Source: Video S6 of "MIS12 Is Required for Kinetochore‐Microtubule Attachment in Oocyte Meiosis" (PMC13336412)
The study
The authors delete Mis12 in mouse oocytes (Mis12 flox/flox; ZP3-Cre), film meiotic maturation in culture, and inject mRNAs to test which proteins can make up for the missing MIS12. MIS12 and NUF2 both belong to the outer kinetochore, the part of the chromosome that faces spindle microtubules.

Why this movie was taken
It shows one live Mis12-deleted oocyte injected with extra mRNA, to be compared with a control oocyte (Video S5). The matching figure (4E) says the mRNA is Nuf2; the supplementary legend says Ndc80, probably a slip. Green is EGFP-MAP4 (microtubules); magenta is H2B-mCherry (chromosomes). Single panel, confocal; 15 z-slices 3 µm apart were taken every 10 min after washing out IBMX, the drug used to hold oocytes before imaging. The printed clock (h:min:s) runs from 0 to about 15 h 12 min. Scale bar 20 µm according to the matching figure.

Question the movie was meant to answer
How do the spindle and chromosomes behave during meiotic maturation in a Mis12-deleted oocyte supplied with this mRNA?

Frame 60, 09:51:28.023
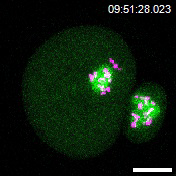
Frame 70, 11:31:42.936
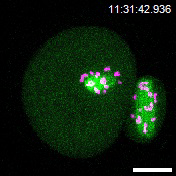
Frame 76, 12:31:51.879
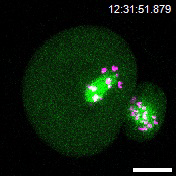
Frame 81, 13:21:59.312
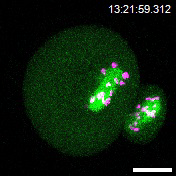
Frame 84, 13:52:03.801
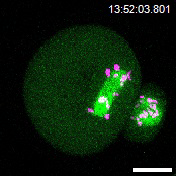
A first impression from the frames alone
The polar body's array stretches and rounds up repeatedly, with about 70-80 min between peaks. Seen: EGFP-MAP4 in the polar body stretches to about 22-28 µm near 9:01, 10:11, 11:31, 12:51 and 14:12, and is short and round near 9:51, 10:51-11:01, 12:31 and 13:52. The peaks are about 70-80 min apart, a regularity the notes did not point out. The polar body's outline often lengthens by 3-5 µm with the array; chromosomes never segregate and no furrow forms. Against strict periodicity: only about five peaks are sampled every 10 min, and the array is still spread out at 15:12, when another rounding would be due. Inference: possible causes are kinesin-5 sliding that buckles or collapses against the cortex, cortical contraction squeezing the array, a rod-shaped array tumbling so that it is periodically foreshortened, or abortive CDK1/APC/C cycling in isolated cytoplasm. The accompanying outline change argues that tilt is not the whole explanation.

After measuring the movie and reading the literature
A polar body's microtubules stretch and shrink irregularly
In this mouse oocyte the microtubule mass in the first polar body looks long and then round again and again for about six hours, with no rhythm that we could detect, and polar bodies in three other Mis12-deleted, rescued oocytes of the same study do much the same.

What could not be tested comes first. There are no z-stacks, no actin or cell-cycle marker and no measurable wild-type polar body, so neither cause nor genotype dependence is settled.

After the first polar body forms, it keeps a bright microtubule array with scattered, condensed chromosomes. The first reader saw the array stretch and round up every 70-80 min. The stretching is there; the rhythm is not supported. Array length over frames 54-92 ranges from 18.7 to 31.1 um, and chromosome extent, a separate channel, follows it (r = 0.87). It is evident by eye. Depending on the required prominence, there are five to nine peaks 20-100 min apart; autocorrelation and spectrum do not exceed short-memory noise (p = 0.87 and 0.57). With 39 points a weak rhythm could be missed.

Real shape change or tumbling? The evidence is mixed. Short arrays are wider (15.0 against 13.2 um), which a tipping rod would not be. But short arrays also have a brighter mean and lower summed signal, and the chromosome cloud does not widen, both of which fit foreshortening. The polar-body outline lengthens with the array (r = 0.66) by about 2 um and trails rather than leads it. That leans towards the array pushing on its container, but this is one polar body and a crude outline.

The length changes occur in 4 of 4 measurable polar bodies: this one and those of oocytes rescued with Ndc80-Mis12 (S9, 15-39 um), Mis12 (S8, 19-34 um) and, less strongly, H2B-Mis12 (S11, 17-27 um). None of the three shows a significant rhythm. A fifth, in S4, shows it by eye. So Nuf2 injection is not needed. In S9 and S11 the oocyte's own spindle is about three times steadier per frame; in S8 its mask leaks and cannot serve as benchmark. The control S5 could not be segmented, and unrescued, uninjected deletions were not opened.

The source passages and supplement read do not mention it. No figure could be displayed, so Fig. 4E is unseen. Shape-changing human second polar bodies are known (PMC11989818); the array's irregular length changes are what I did not find in a limited search.

Best reading, about 45%: irregular length change of a free array in a small cell. Tumbling, about 35%, is the main rival. A cell-cycle oscillator has no support here. One decisive test would be z-resolved array length each minute with an actin marker, in wild-type and deleted oocytes.

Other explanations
1. Tumbling in 3D with foreshortening as the main cause, about 35%. For: the array turns in the plane, short arrays are brighter per pixel with lower summed signal, and the chromosome cloud does not widen. Against: array mask widens when short (partly a threshold effect) and outline changes with it; a rotating non-spherical PB could give both. Needs z-stacks; not testable here.
2. Cortical or amoeboid squeezing of the PB, about 15%. For: shape-changing human second polar bodies are published; outline covaries with array (r = 0.66). Against: outline trails rather than leads, and changes about 2 um when the array changes by 6-10 um. No actin marker.
3. Abortive CDK1/APC/C cycling, under 5%. No rhythm found, no furrow, chromosomes stay condensed. No reporter, so untested directly.
4. Segmentation or display artefact as the whole effect, under 5%: visible by eye and in both channels.
A separate question, genotype: NUF2 injection as sole cause is unlikely, since three oocytes with other mRNAs show it. Dependence on Mis12 deletion is not excluded: no wild-type PB was measurable and rescue may be incomplete.

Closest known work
PMC11989818, passages opened, nearest: human second polar bodies classed in time-lapse as static, amoeboid (120 of 282), shrinking, fragmenting or ruffling (expanding and contracting). Same: a PB repeatedly changes shape. Differs: human, second PB, outline only in the passages read. Left as new: irregular length changes of the microtubule array inside a mouse first PB, counted in 4 PBs.
PMC7341875, one passage opened: spindle length in Nampt-depleted mouse oocytes; the passage does not cover the PB array after extrusion.
Not opened, openings only: PMC10569601, microtubules oppose actomyosin ingression in C. elegans oocytes; PMC7253481, Prc1-rich kinetochores and MI spindle bipolarization in mouse oocytes.
Nine title-and-abstract searches of open papers showed no paper on the PB array's repeated lengthening and rounding; this is a limited search.

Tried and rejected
Segmentations by distance watershed failed; oocyte-ellipse subtraction cuts the inner PB, used only for the crude outline; a best dark dividing line worked on the overlay and gives the array length. The 70-80 min period was tested by three peak prominences, autocorrelation and whitened spectrum against AR(1) and not supported. Tilt of a fixed rod was tested by width and signal, with mixed result, and is kept as the main rival. S5 segmentation failed. S1, S2, S3, S7 and S10 were not opened (five-movie limit), so neither unrescued, uninjected deletions nor the other control were checked.
Missing and not possible now: z-resolved length, a synthetic positive control for the period test, outline in S8, S9 and S11, a wild-type PB.

